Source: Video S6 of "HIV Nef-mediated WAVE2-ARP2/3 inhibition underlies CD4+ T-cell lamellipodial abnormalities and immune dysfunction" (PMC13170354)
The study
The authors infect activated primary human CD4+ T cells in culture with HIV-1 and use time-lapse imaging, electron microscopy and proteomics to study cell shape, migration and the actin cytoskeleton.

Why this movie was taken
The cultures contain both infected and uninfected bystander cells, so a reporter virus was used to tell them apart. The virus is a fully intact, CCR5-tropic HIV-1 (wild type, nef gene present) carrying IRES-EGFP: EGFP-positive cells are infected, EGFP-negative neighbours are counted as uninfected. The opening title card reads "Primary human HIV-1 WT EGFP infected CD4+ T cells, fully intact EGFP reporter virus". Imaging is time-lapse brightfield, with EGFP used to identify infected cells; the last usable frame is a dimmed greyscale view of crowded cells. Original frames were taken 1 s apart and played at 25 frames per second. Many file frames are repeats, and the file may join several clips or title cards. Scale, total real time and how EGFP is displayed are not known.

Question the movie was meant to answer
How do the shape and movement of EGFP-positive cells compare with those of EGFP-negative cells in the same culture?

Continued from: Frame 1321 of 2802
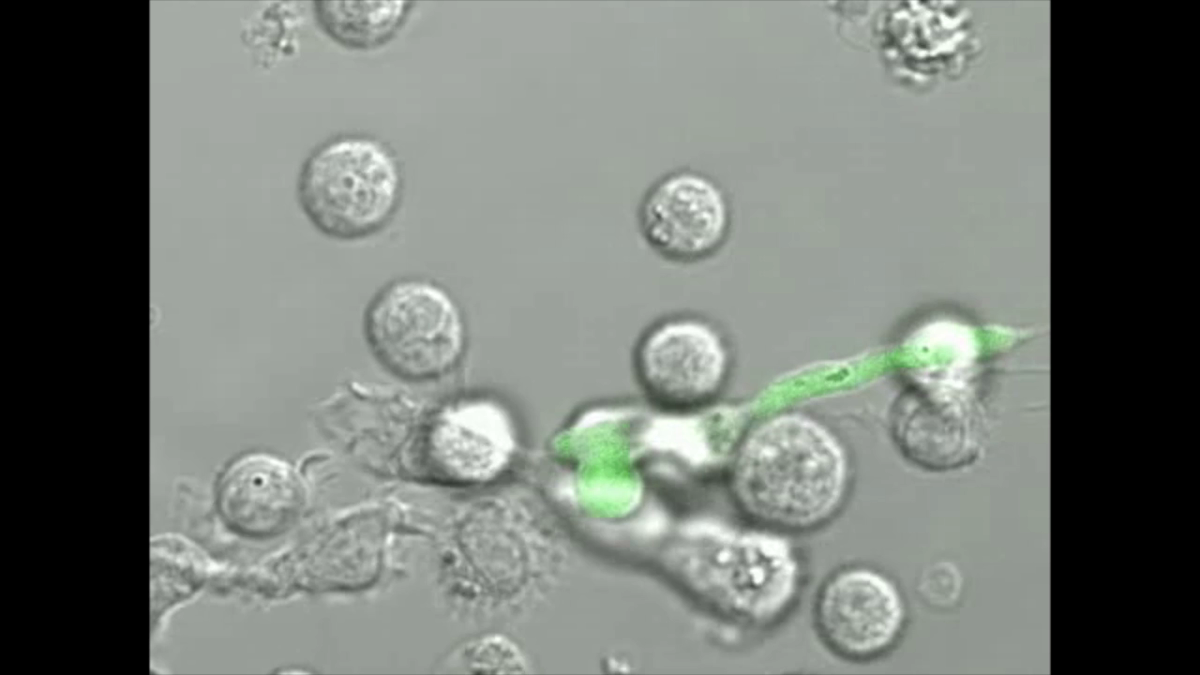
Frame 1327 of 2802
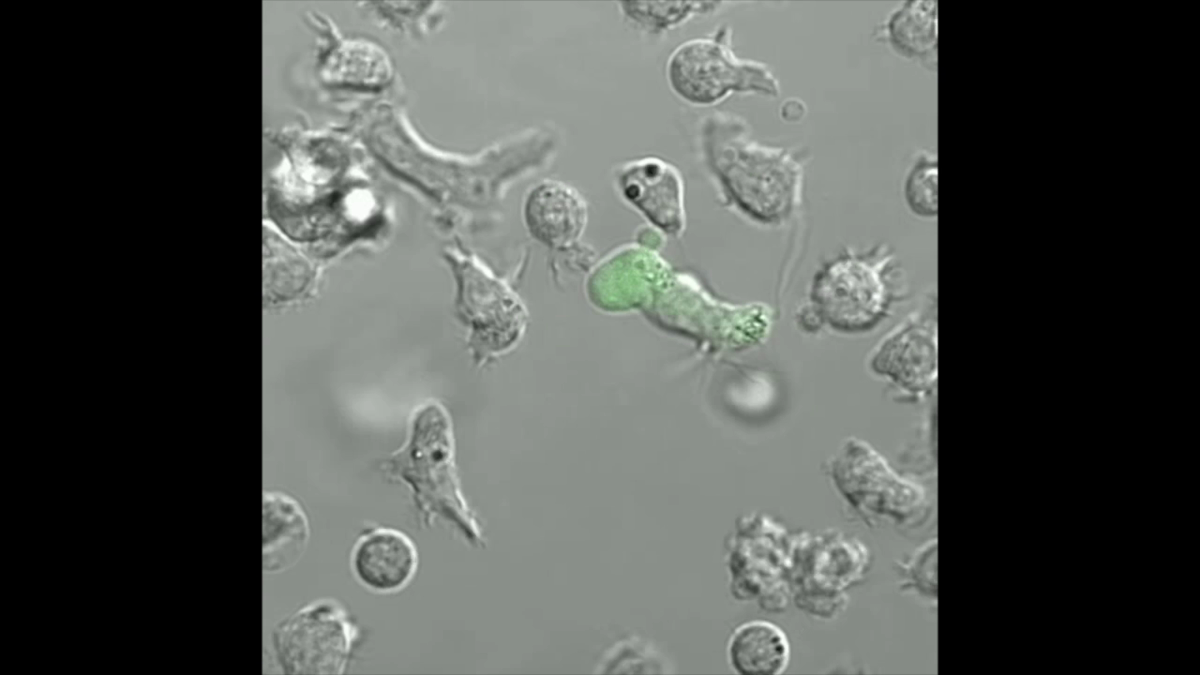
The movie cuts to another field, so this is a new infected T cell, and the two-part structure is left unresolved. This cell is polarised but moderately stretched, about three round-cell diameters long. One end is a smooth, rounded lobe filled with EGFP; the other is a narrower body ending in a vesicle-packed tip. The smooth lobe lacks ruffles, so it is probably inflated by cortical pressure, while the vesicle-rich end resembles a uropod. Fine fibres beside that end may be retraction fibres still holding the substrate. A small EGFP-filled sphere lies between the lobe and a vacuolated EGFP-negative cell; it is probably a bleb or shed cytoplasm, and does not show virus transfer.

EGFP-negative cells here are strikingly polarised: several are wedge- or pear-shaped, one trails a thin tail, and a curved one is at least as long as the infected cell, unless it is two overlapping cells or recently infected. This weakens the shape contrast drawn from fields of mostly round bystanders. Direction and rear release cannot be judged yet.

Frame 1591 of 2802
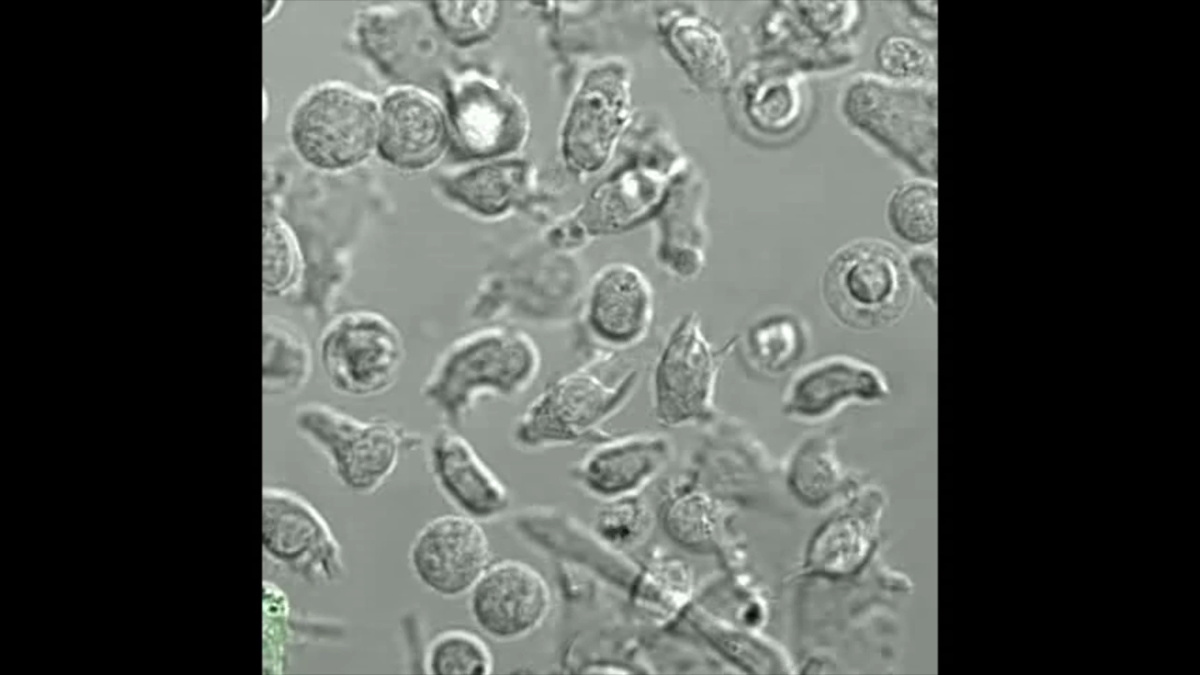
This infected T cell crawls with its broad EGFP-filled end leading and its vesicle-packed tip trailing, which supports reading that tip as a uropod. The smooth lobe first spreads into a wide, fine-spiked front, probably as actin polymerisation takes over from bleb-like swelling. The cell then turns, rounds up its front and stretches between crowded neighbours before leaving the field tip-last. Haloed, probably dead cells barely shift during the later part, so drift alone does not explain this travel, although nearby round cells move partly the same way.

The rear stays narrow but keeps following, so myosin-driven retraction and adhesion release still work here. As in the sparse-field cell, an infected cell can thus keep a drawn-out rear and still carry it forward.

EGFP-negative cells keep changing between compact polarised, round and ruffled forms. By the end, a straight EGFP-negative structure spans several cell diameters. It may be overlapping cells or one not yet expressing the reporter, but it further blurs a contrast based on length alone.

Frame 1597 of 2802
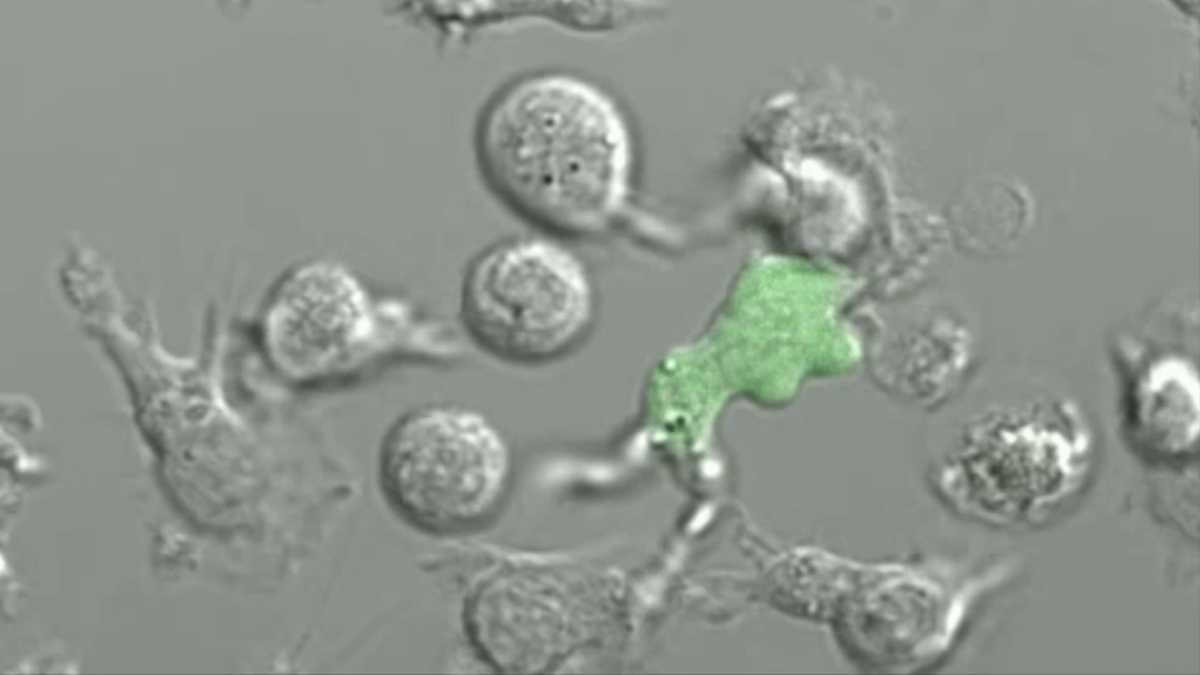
The movie cuts to another field, so this is a new infected T cell, and the previous one's story ends as it leaves view. This cell is polarised but compact, about two to three round-cell diameters long. EGFP fills a broad end with several blunt lobes, pressed toward granular, probably dying neighbours, and a narrower end packed with vesicles that resembles a uropod. The lobes are probably short actin-driven protrusions or blebs.

Two bright, EGFP-negative strands, one beaded, meet at the vesicle-rich end. They could be its own tail, too thin or too far out of focus to show EGFP, or processes of neighbours stuck to it; movement should decide.

EGFP-negative cells are also far from uniform: two rounded cells bear stalk-like tails, and a flattened, well-spread one extends a long arm with fine spikes. Tails and spreading are therefore shared with bystanders here, and this infected cell is not the most elongated. Direction and rear release cannot be judged yet.

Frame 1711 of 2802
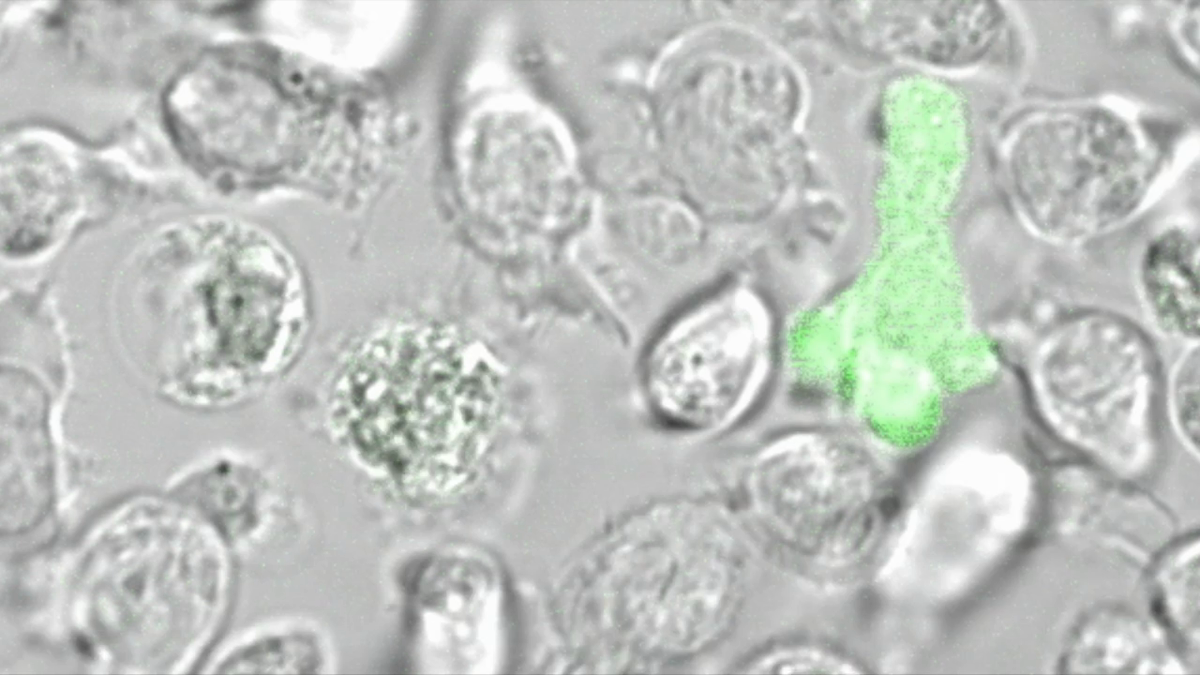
The infected T cell pulls at one end while its rear stays split in two, and it makes little net progress. EGFP spreads through one strand and shows up at the end of the other, so these are probably the cell's own tails. That corrects my last note, which called them EGFP-negative and the cell compact. One tail swells into an EGFP-rich, curved tip that later shrinks to a small hook and swings downward. A tip that fills, curls and sweeps so freely is not held to the dish, so unreleased adhesion does not explain why this tail persists; it behaves more like an active, fluid-filled protrusion. The front meanwhile narrows to wedge between two neighbours, then broadens into a lobed mass against the granular one, so protrusion and cortical contraction still work at both ends. The EGFP-poor middle may be squeezed of cytoplasm or out of focus.

Two stalked EGFP-negative cells lose their tails, though a spread one keeps its long arm.

The movie then cuts to a new infected cell: a thick EGFP-filled column with rounded, probably bleb-like lobes at one end. Its direction is unknown.

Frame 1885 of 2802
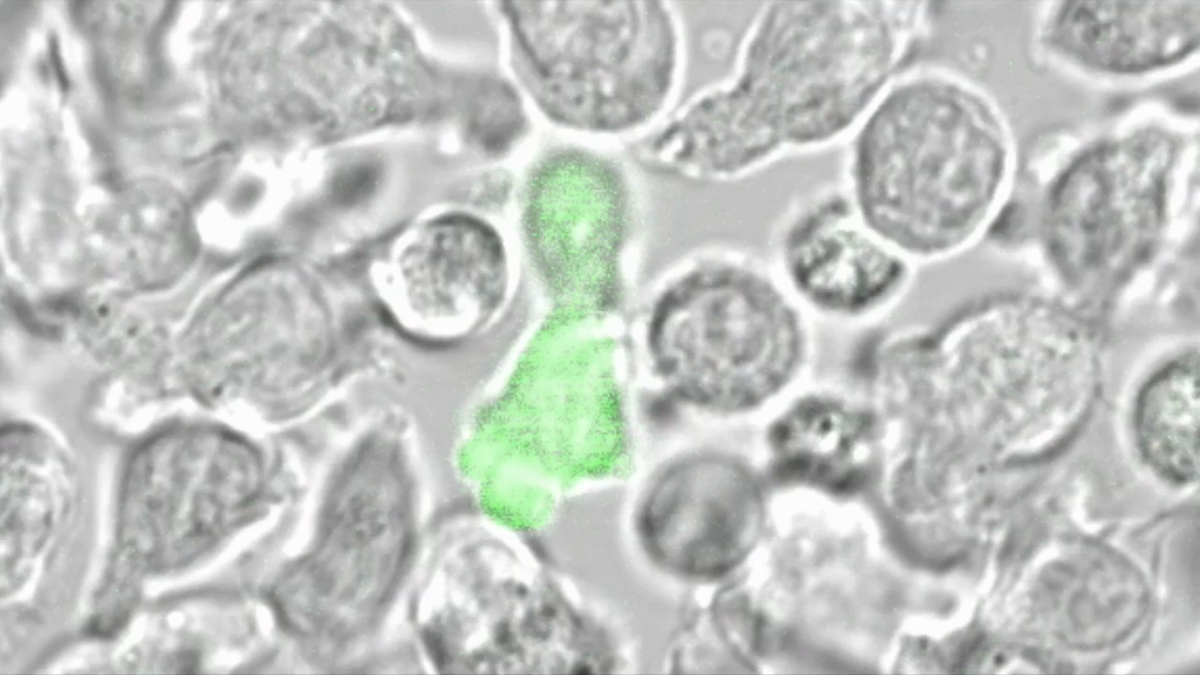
The infected T cell constantly remodels its lobed end but does not keep a steady course. EGFP-filled lobes swell and retract there, probably as pressure-driven blebs. The end then spreads into a broad sheet beside a bright round neighbour, more likely through actin polymerisation, before compacting and putting out lobes again.

The thick column becomes a rounded knob behind a neck. That neck relaxes when the cell shortens into a stout rod, then narrows again. Such reversibility favours myosin-driven constriction in one cell over two touching cells or a division furrow, though a syncytium remains possible. Here the rear is drawn in repeatedly rather than stuck, supporting uneven retraction.

Relative to a ballooned, probably dead cell, the infected cell first shifts toward its lobed end, then back toward the knob. Dead cells also change position throughout, so drift contributes and neither end is a secure leader.

Most EGFP-negative neighbours are round or compactly polarised, but some carry pointed tails, and one has a narrow, knobbed extension, so necks are not unique to infection.

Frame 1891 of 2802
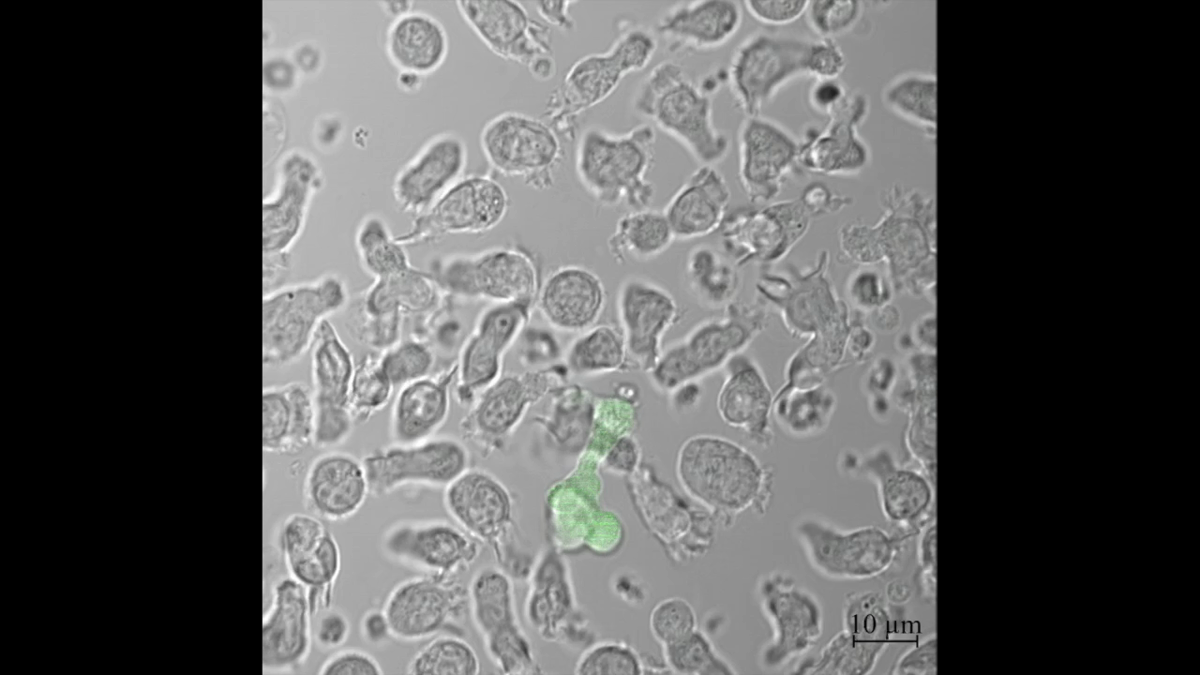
The movie cuts to a wider field, so this is a new infected T cell and the lobed one before it is left unresolved. This cell is drawn into two masses joined by a thin, beaded neck: smooth, rounded EGFP-filled lobes, probably pressure-driven blebs, at one end, and a smaller granular body, perhaps a uropod, at the other. EGFP runs through the neck, so cytoplasm looks continuous, though a small syncytium remains possible.

The scale bar finally gives sizes: the cell is roughly 25 µm long with a neck about 3 µm wide, whereas round neighbours are about 8 to 9 µm across.

It is the only clearly EGFP-positive cell among dozens, making this the broadest bystander sample so far. Most are polarised, with ruffled fronts and knob-like rears, often 12 to 18 µm long, so roundness in earlier fields was not typical of uninfected cells. A branched neighbour, perhaps two overlapping cells, approaches the infected cell's length. Direction and rear release cannot be judged yet.

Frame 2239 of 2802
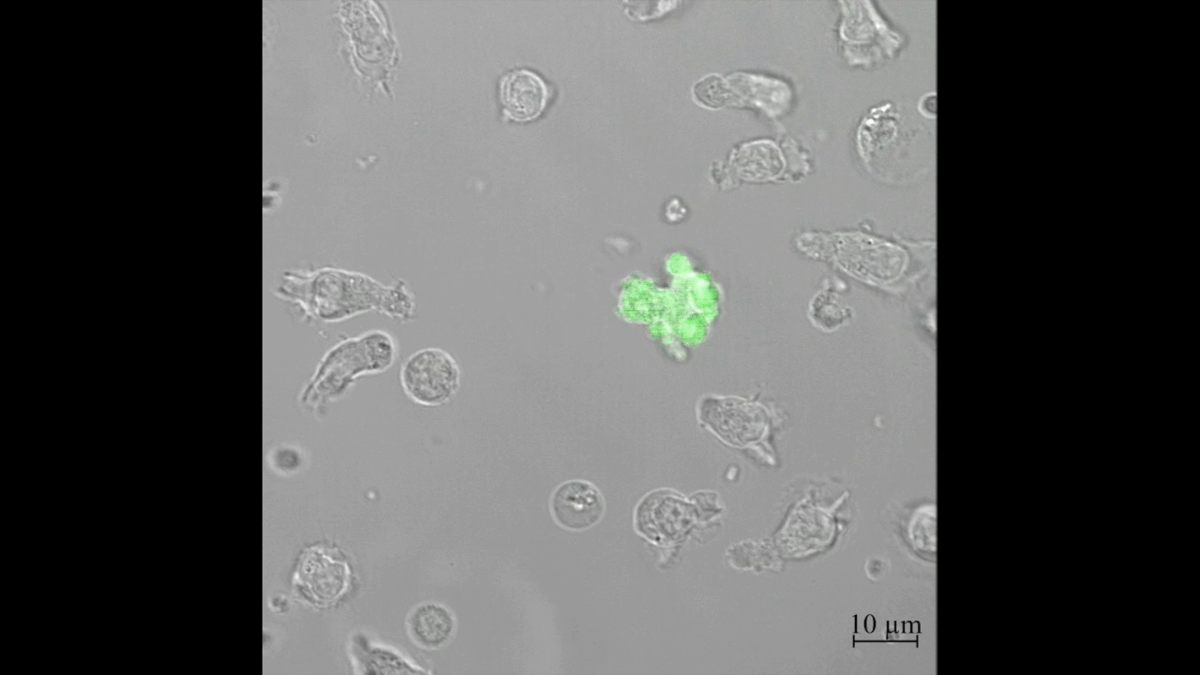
The two-part infected cell keeps its lobes and neck, shifting with the whole field, so it makes little progress of its own. After a cut, another infected cell is drawn out over roughly 35 µm: smooth EGFP-filled lobes, a granular swelling, then a tapering tail reaching toward a dark, probably dead cell. It then travels about 30 µm lobed end first. The tail tip leaves the dead cell, the granular rear follows, and a thin arm from that rear curls with the body around a small granular cell. Its rear is thus released.

In the fields that follow, the EGFP-positive cell is compact, without a long arm. A spiky-edged one still moves about 30 µm past nearly stationary neighbours; ones with rounded lobes on several sides, about 16 µm across, move much less once field drift is removed. Long tethers are therefore not a constant feature of infection. Lobes on several sides suggest that myosin-driven pressure pushes out blebs without one dominant front. Early apoptosis remains possible, as does a syncytium or clump.

Most EGFP-negative neighbours keep a single axis, with a ruffled front and knob-like rear, and some reach 20 µm, so the clearer contrast here is disordered polarity more than length. Views change completely, so I cannot confirm it is one cell.

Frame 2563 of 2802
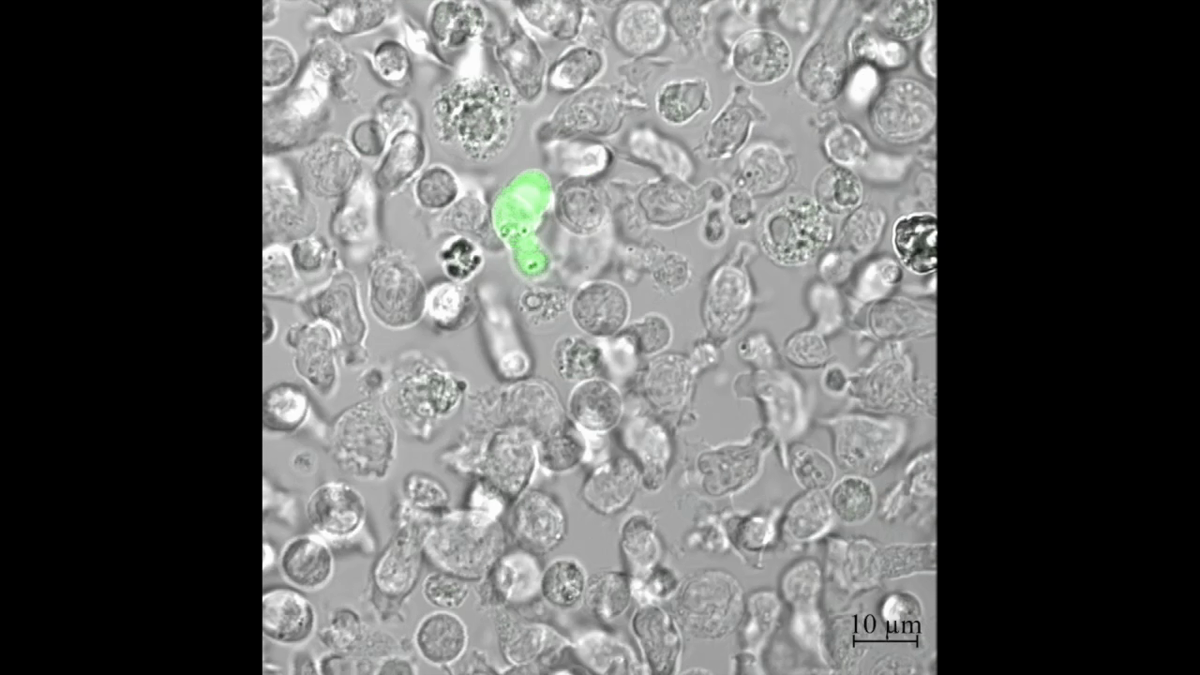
The lobed infected cell keeps its many-sided, bleb-like form until the cut. The next infected T cell, in a crowded field, is different: it holds one axis throughout. Its EGFP-filled body bears several rounded lobes, then smooths, lobes again and narrows, while opposite it a knob-tipped, vesicle-bearing stalk persists and resembles a uropod. My emphasis on disordered polarity therefore does not apply to all infected cells.

Relative to a large granular, probably dead cell that stays beside it, the infected cell first shifts several micrometres away, then returns about 10 µm. During the return the body swings ahead and the stalk ends up trailing. The rear is thus carried along, probably by myosin-driven contraction with workable adhesion release, yet never absorbed into the body. A smaller dark dead cell is displaced too, so pushing or drift contributes.

At roughly 15–19 µm, this infected cell is no longer than several polarised EGFP-negative neighbours, and many of those carry a narrow, knob-like rear too. Its smooth, lobed front is therefore more distinctive than its stalk or its length: polarity is kept, but the leading edge blebs where bystanders ruffle.

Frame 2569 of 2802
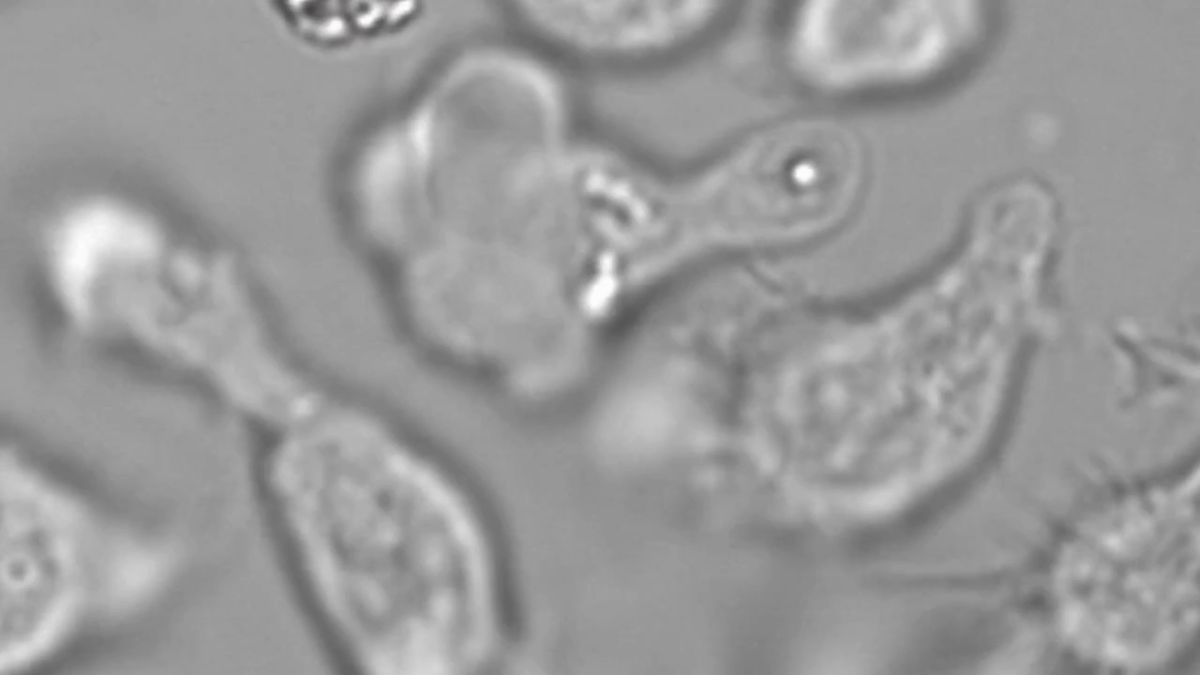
The movie now replays the stalked infected cell just seen, enlarged about 4.5-fold and without the EGFP overlay: cell, vesicles and neighbours match the earlier images one for one. The central cell is therefore infected, and its neighbours are the EGFP-negative cells of the same field.

Its body quickly changes from a smooth two-lobed form into several rounded lobes. They look smooth and free of granules, as expected when cortical pressure pushes cytoplasm out faster than organelles follow, so blebbing is likelier than Arp2/3 ruffling. Bright refractile vesicles or lipid droplets regroup where the body meets the stalk, while the stalk persists. Pressure is thus expressed at the body, opposite the uropod-like rear.

A granular EGFP-negative neighbour differs: its fringed, finely textured body stays broadly in place while its narrow end draws closer, so the cell shortens, probably by myosin-driven rear contraction. Another neighbour has a long narrowed end, or is two touching cells, and a third bears fine filopodia-like spikes. At this scale the contrast is between smooth lobes on the infected cell and fine, fringed edges on bystanders.

